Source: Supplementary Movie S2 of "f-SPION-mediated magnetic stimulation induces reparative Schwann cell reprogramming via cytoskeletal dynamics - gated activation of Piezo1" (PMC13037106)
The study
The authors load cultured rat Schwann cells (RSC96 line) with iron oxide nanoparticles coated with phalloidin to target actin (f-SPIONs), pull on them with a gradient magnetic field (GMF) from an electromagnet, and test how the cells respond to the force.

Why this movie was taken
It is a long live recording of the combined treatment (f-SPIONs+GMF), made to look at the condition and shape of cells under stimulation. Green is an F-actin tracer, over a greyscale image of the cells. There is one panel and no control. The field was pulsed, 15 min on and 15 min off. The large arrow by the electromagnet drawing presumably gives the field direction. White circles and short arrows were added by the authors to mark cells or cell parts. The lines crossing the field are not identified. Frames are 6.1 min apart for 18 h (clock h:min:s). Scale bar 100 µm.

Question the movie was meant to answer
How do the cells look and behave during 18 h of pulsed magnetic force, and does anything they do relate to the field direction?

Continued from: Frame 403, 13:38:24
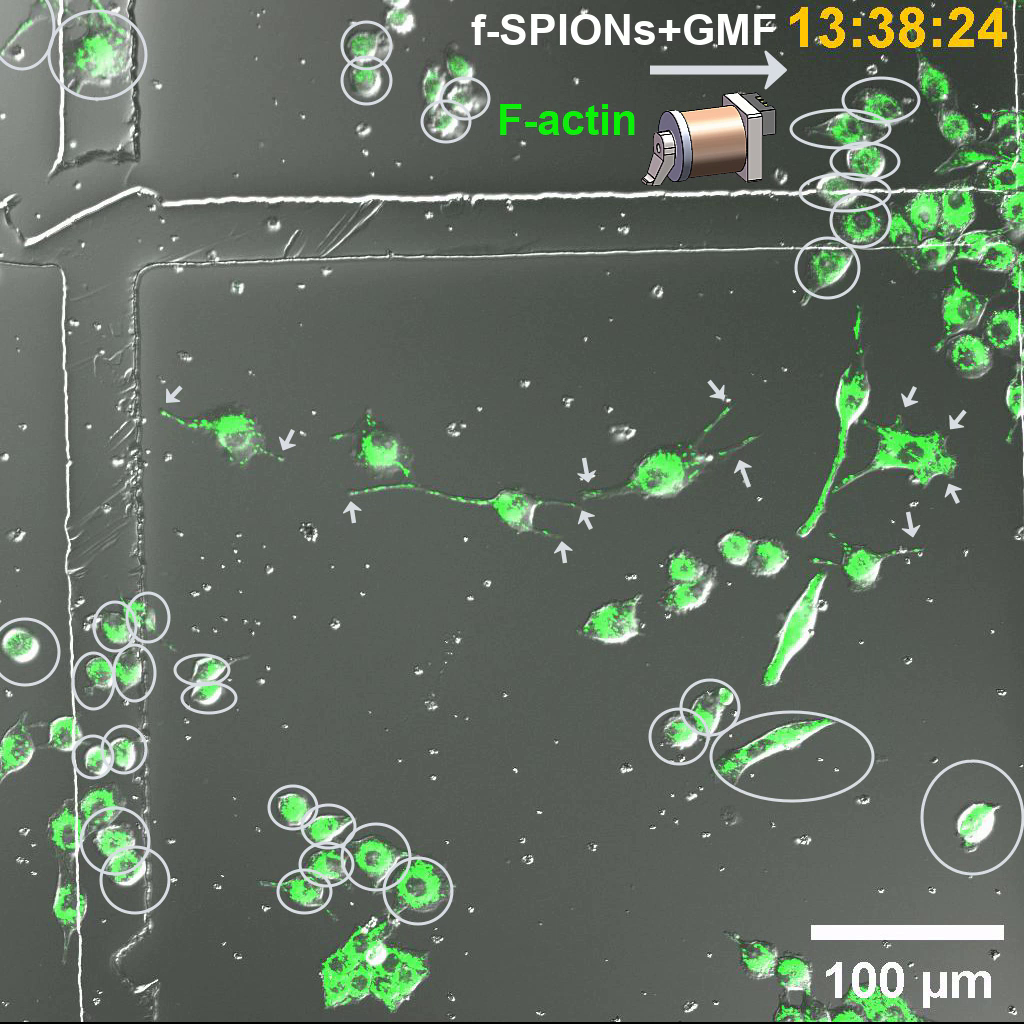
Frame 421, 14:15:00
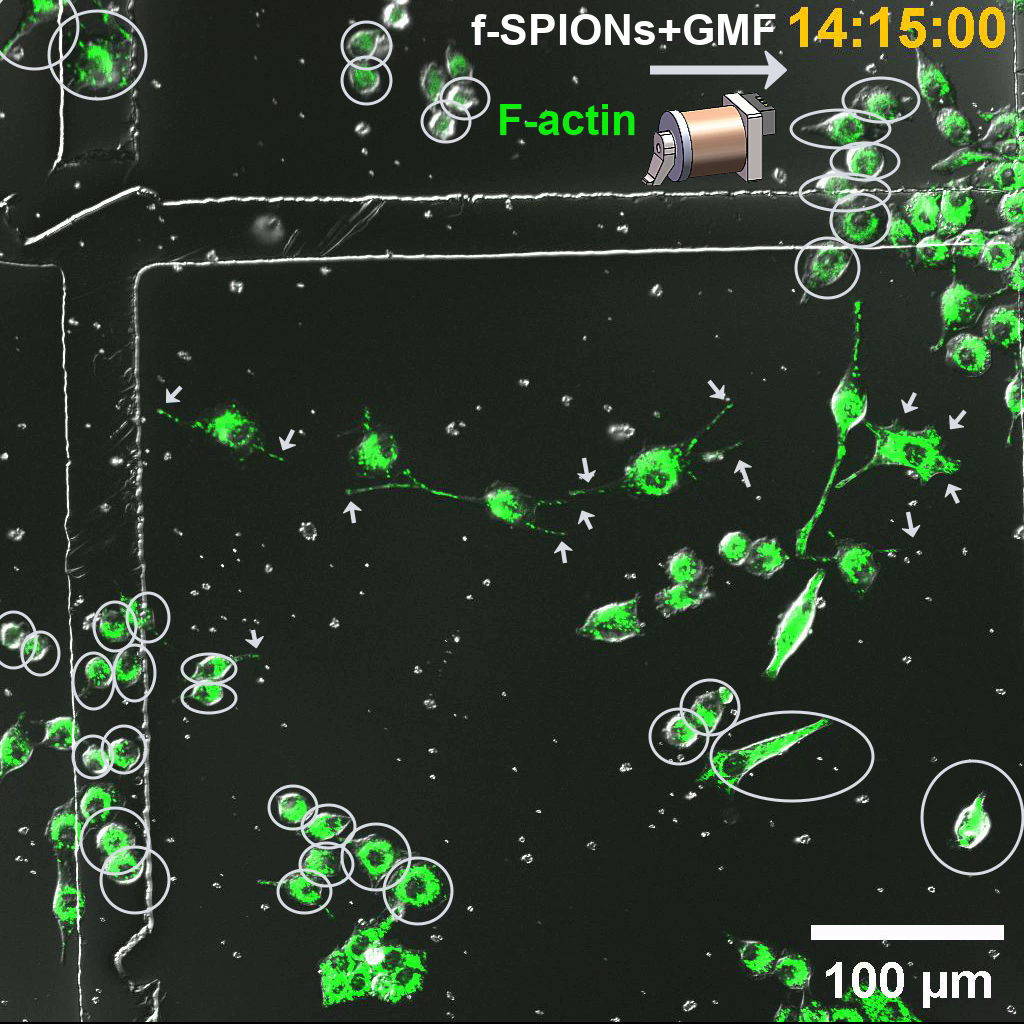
The left-edge cell completes the division its rounding suggested: it elongates by 13:56 and is two daughters by 14:02, oblique but closer to the field arrow than across it. Beside the left strip, the upper daughter of the pair that cleaved by 13:14 extends a thin process with the arrow, though its body barely moves. Polarity is therefore returning within an hour of cleavage.

The compact cluster is not following that course. Its first bright sphere still hasn't divided, and from 13:56 a second cell at the lower edge turns granular and refractile. Repetition in neighbouring cells suggests local stress or death, but that is a guess from shape alone.

The lower central and oblique cells each shift about 4 µm against the arrow, both keeping trailing fibres. The upper-ridge cell moves its body about 7 µm and its tip about 10 µm across it, reaching the rear process of the cell above the round pair, whose leading process shortens by over 10 µm. Rear adhesion probably limits these bodies' speed.

The isolated cell stays single and gains a tapered point, favouring partial respreading over cytokinesis, though it remains refractile. The darkened background again makes tracer brightness uninformative.

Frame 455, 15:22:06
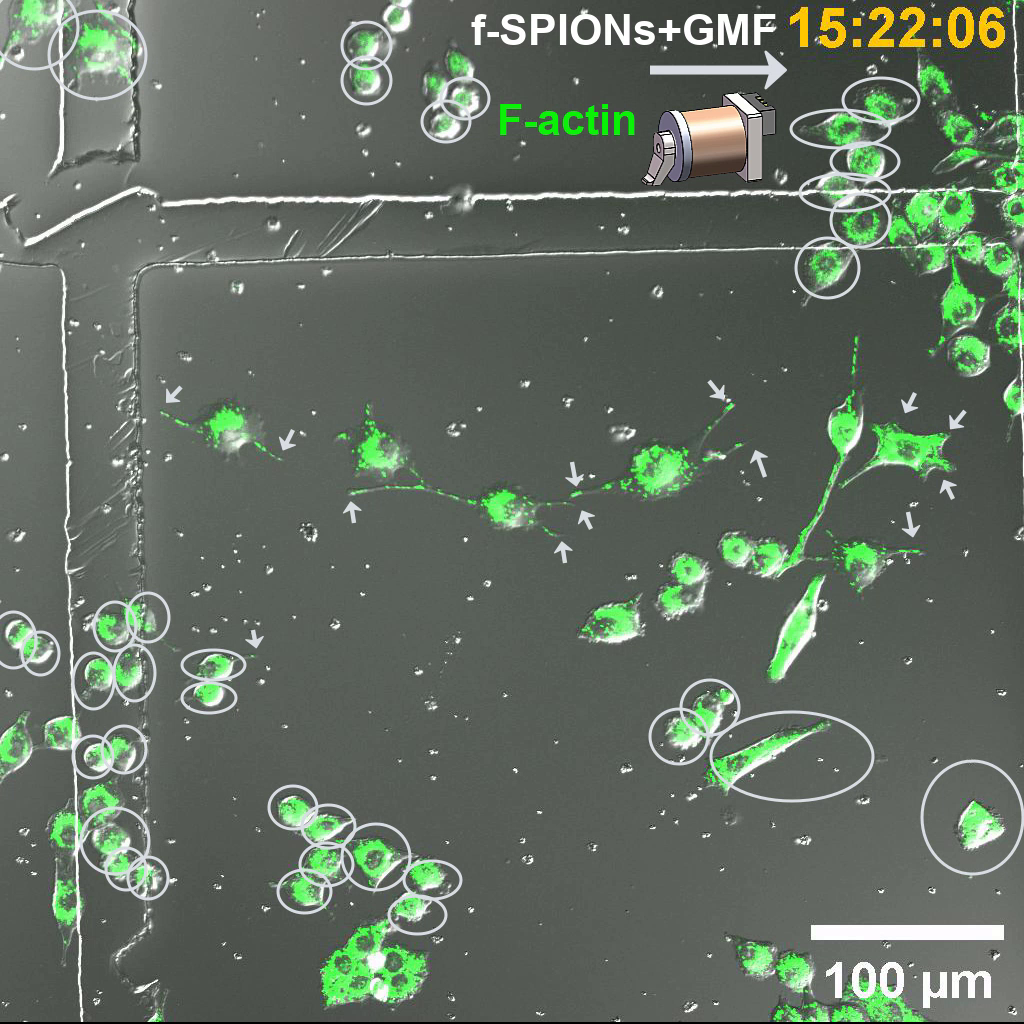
The cells are still entering mitosis late in the recording. In the lower circled group, the broad cell nearest the compact cluster rounds by 14:45 and is two daughters by 15:09, aligned closer to across the field arrow than along it. In the left strip, another circled cell has become two by 15:22, roughly along the arrow, so division axes remain mixed.

The upper-ridge cell moves across the arrow: it loses about 15–20 µm of rear process, mostly by 14:45, and its body and front tip each advance about 13 µm. This time rear shortening and forward transport overlap, probably through adhesion release and myosin contraction. The cell above the round pair regrows its leading process about 13 µm with the arrow, reversing its earlier loss. The lower central and oblique cells nearly stall, holding their overlapping processes without recoil.

The isolated cell stays single but broadens into a triangle after 15:09, supporting partial respreading, though it remains refractile.

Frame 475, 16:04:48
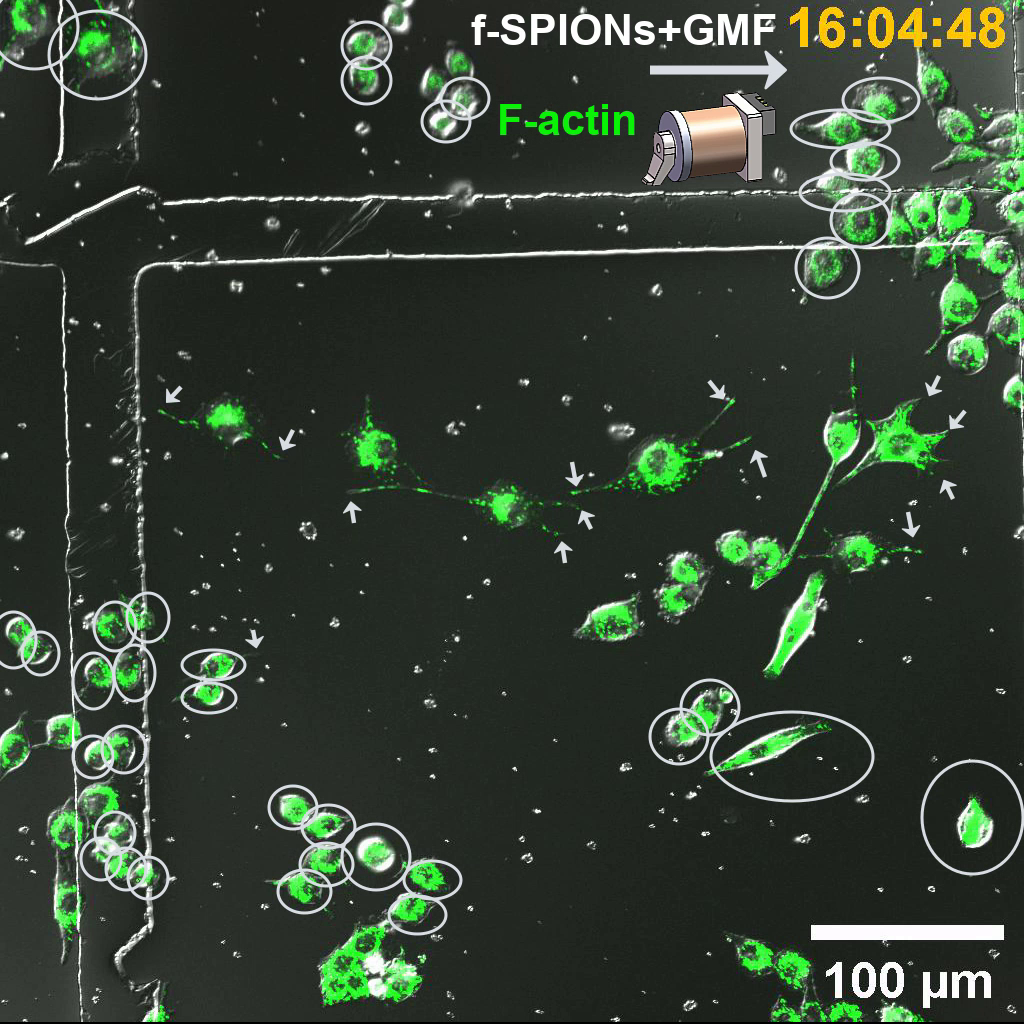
Cells at different places are now dividing or deteriorating. In the left strip, a circled cell is two by about 15:58, aligned more across the field arrow than along it. In the lower circled group, the large spread cell stays flat until about 15:46, then rounds into a refractile sphere by 16:04, probably entering mitosis, though no cleavage shows yet. Just below it, the compact cluster comes apart: between 15:34 and 15:46 two spread cells at one side pull away from the rest, become lobed and refractile, and leave fragments by 16:04. The two older spheres beside them still have not divided. Neighbouring collapse without cleavage suggests blebbing and death, but no death marker is present.

The upper-ridge cell loses about 10 µm of rear process by 15:28, then holds it. Its body slides only about 4 µm, while its front gains roughly 15 µm past the round pair, across and partly against the arrow. The lobed cell draws out pointed extensions, the clearest across the arrow, while the oblique cell lengthens a rear fibre about 5 µm with it. The lower central cell stays stalled.

The isolated cell narrows from a triangle to a spindle after 15:58, so its respreading wasn't sustained.

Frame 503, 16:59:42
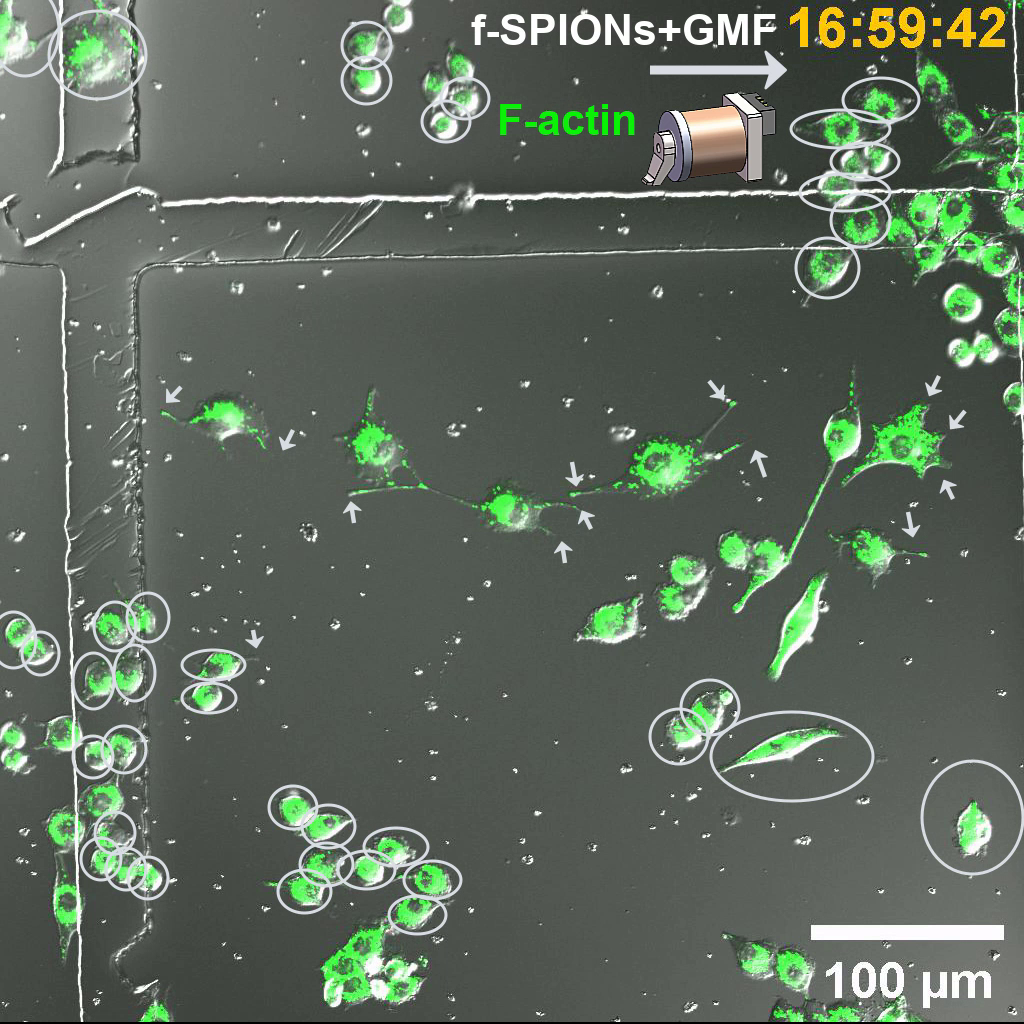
Several cells complete mitosis late in the recording, so the cytokinetic actomyosin machinery still works after nearly 17 h. The rounded cell in the lower circled group is two daughters by 16:29, confirming mitosis. In the upper-ridge column, a circled cell has cleaved by 16:47; it was itself born by 1:32, so it completed a full cycle in about 15 h under the combined treatment. A cell in the cluster at the right edge splits by 16:59, and its neighbour has withdrawn its process and rounded. These three daughter pairs lie nearer along the field arrow, but an uncircled left-edge cell divides across it, so axes remain mixed.

In the compact cluster below the lower circled group, another edge cell shrinks into a refractile body by 16:59, alongside the undivided spheres and the lobed cells. The decline there is spreading between neighbours while cells elsewhere still divide.

The upper-ridge cell advances its tip about 15 µm, across and partly against the arrow, while its body stays put, so extension again precedes any body transport. The cell above the round pair loses over 20 µm of rear process and shifts its body about 5 µm with the arrow, consistent with rear release and contraction. The isolated cell remains an undivided spindle.

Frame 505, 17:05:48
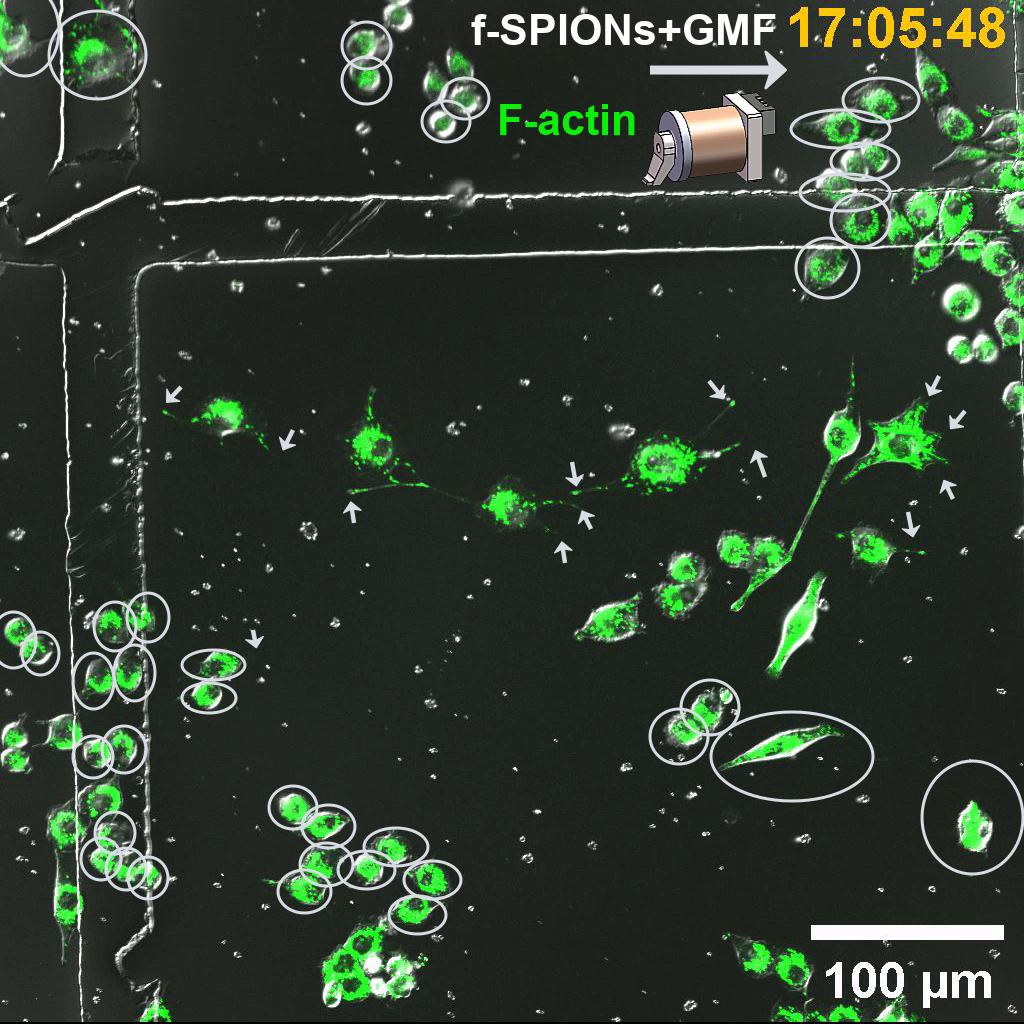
The cells mostly hold their shapes over these six minutes, with bodies and leading tips staying within a few micrometres of where they were. This suggests that adhesions are bearing the load in established processes. The upper-ridge cell keeps its long front past the round pair, and its body still hasn't followed the roughly 15 µm advance seen in the last note, so extension and body transport remain separate steps. The central cells keep their overlapping contacts without recoil, and the lobed cell keeps its points.

In the cluster at the right edge, the new daughters remain round, refractile and side by side, as expected before adhesions rebuild. Their rounded neighbour is still a single sphere, consistent with mitosis but with no cleavage yet. The isolated cell stays an undivided spindle.

No cell turns or shifts visibly with the field arrow, though one short interval can't rule out a slow response. The abrupt background darkening makes the tracer look more vivid without showing actin gain.

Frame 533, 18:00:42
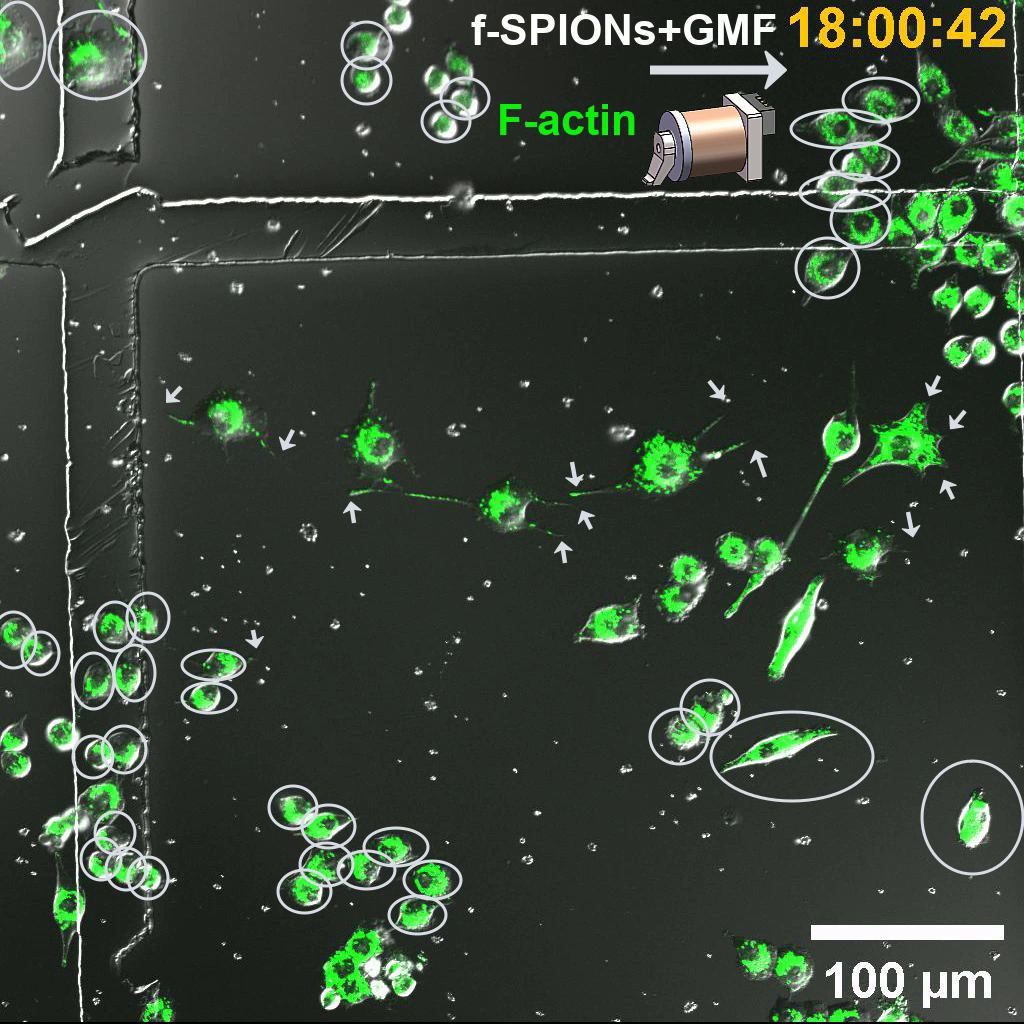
The cells end the recording still dividing and remodelling in most places, with no common turn toward the field arrow, but one cluster has visibly deteriorated. The rounded neighbour in the right-edge cluster has split by 17:24, confirming mitosis, and its daughters lie along the arrow beside the earlier pair, which remains round and refractile an hour after cleavage. A left-strip cell has rounded, perhaps entering mitosis. In the compact cluster below the lower circled group, about half the cells are now refractile or lobed; the oldest sphere has stood about four and a half hours without dividing, whereas mitotic cells elsewhere cleave well within an hour of rounding. Local death is likely, though unproven.

The cell above the round pair withdraws its leading process, mostly around 17:24–17:30, and broadens without following it, probably because front adhesions failed. The oblique cell's upper rear fibre shortens by roughly 10 µm while its body holds, and the upper-ridge cell's tip gains only a few micrometres. The isolated cell remains an undivided spindle.

Over 18 h, division and crawling persist under combined treatment, but movement mainly follows each cell's own processes and contacts. Without controls, the movie can't separate effects of force, phalloidin, light or crowding on rate, shape or survival.

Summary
RSC96 Schwann cells crawl by extending an actin-rich process, anchoring it, then pulling the body in while the rear releases, probably by myosin contraction, as shown in other Schwann cells (PMC3522601). They leave this cycle to divide, withdrawing processes and rounding first. At 00:01 the cells are already mixed: bipolar, flattened or rounded, with several orientations. Divisions begin within the first hour (cleavage at 0:56) and continue past 17 h. One cell born by 1:32 divides again at 16:47, a cycle of about 15 h. From 6:07 to 9:16 the lower central cell carries its body about 100 µm with the field arrow, extends back against it from about 8:57, and moves its body back about 35 µm, mostly after 11:05. The oblique cell leads against the arrow from the first hour, and its trailing process collapses at 12:13–12:19. The upper-ridge cell moves across the arrow. From about 12:25 the compact cluster below the lower circled group deteriorates cell by cell, with bright spheres that never divide and lobed, fragmenting neighbours by 16:04.

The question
The movie answers this partly. Most cells stay active under combined treatment: they extend, retract, migrate and divide to the end (0:56, 9:16, 13:14, 17:24). Condition is not uniformly good, because about half of one cluster looks stressed or dying by 18:00. The movie doesn't show a shared response to field direction, although the authors' caption reports extension along the field. From 6:07 to 18:00, bodies end about 70 and 40 µm with the arrow (lower central cell, cell above the round pair), nearly 70 µm against it (oblique cell), about 90 µm across it (upper-ridge cell) or almost where they began. A rough measure of tracer orientation in the open field shows no clear rise in alignment. Division axes are mixed (11:05–11:36, 13:38), and two mothers lying along the arrow divide across it (1:32, 2:27). Some cells do lie near the arrow, but the central group started that way (00:01), and ridges and contacts also guide cells. A weak bias needs more cells. Without controls, the movie can't say whether force or phalloidin changes survival, shape or speed, and responses to individual pulses weren't resolved.

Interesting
One cluster fails while its neighbours divide. A cell turns granular at 12:25 and stays a bright, undivided sphere from 13:26 to 18:00; others follow at 13:56, 15:46 and 16:59. Uneven particle load, crowding, light or force could cause it. I'm sure of the decline, fairly sure it is death, unsure why. Test: image a caspase reporter and particle load, with particles, field and light varied separately.

Sisters differ. The two daughters of the oblique division (2:27) separate; one stays spread, while the other rounds by 9:16, stays round to 13:32 and becomes an undivided spindle. It rounded only seven hours after birth, so reversible loss of adhesion fits better than mitosis. Compactness isn't just a late effect either: early column daughters (1:32, 2:27) also stay compact, while lower-group daughters born at 15:09 flatten within the hour. I'm sure of the lineage, not the cause. Test: measure each sister's inherited particles and its adhesion.

Cells keep overlapping processes for hours without recoil (central and oblique cells, 14:15–18:00). Other Schwann cells nearly always retract on contact, and they overlap when N-cadherin, which presents the repulsive Slit2/3 signal, is knocked down (PMC11052573). Repulsion may be weak here, from the cell line or the treatment. I'm fairly confident of persistence; the mechanism is a guess. Test: compare N-cadherin and Slit2/3 and score contacts, with and without particles and field.

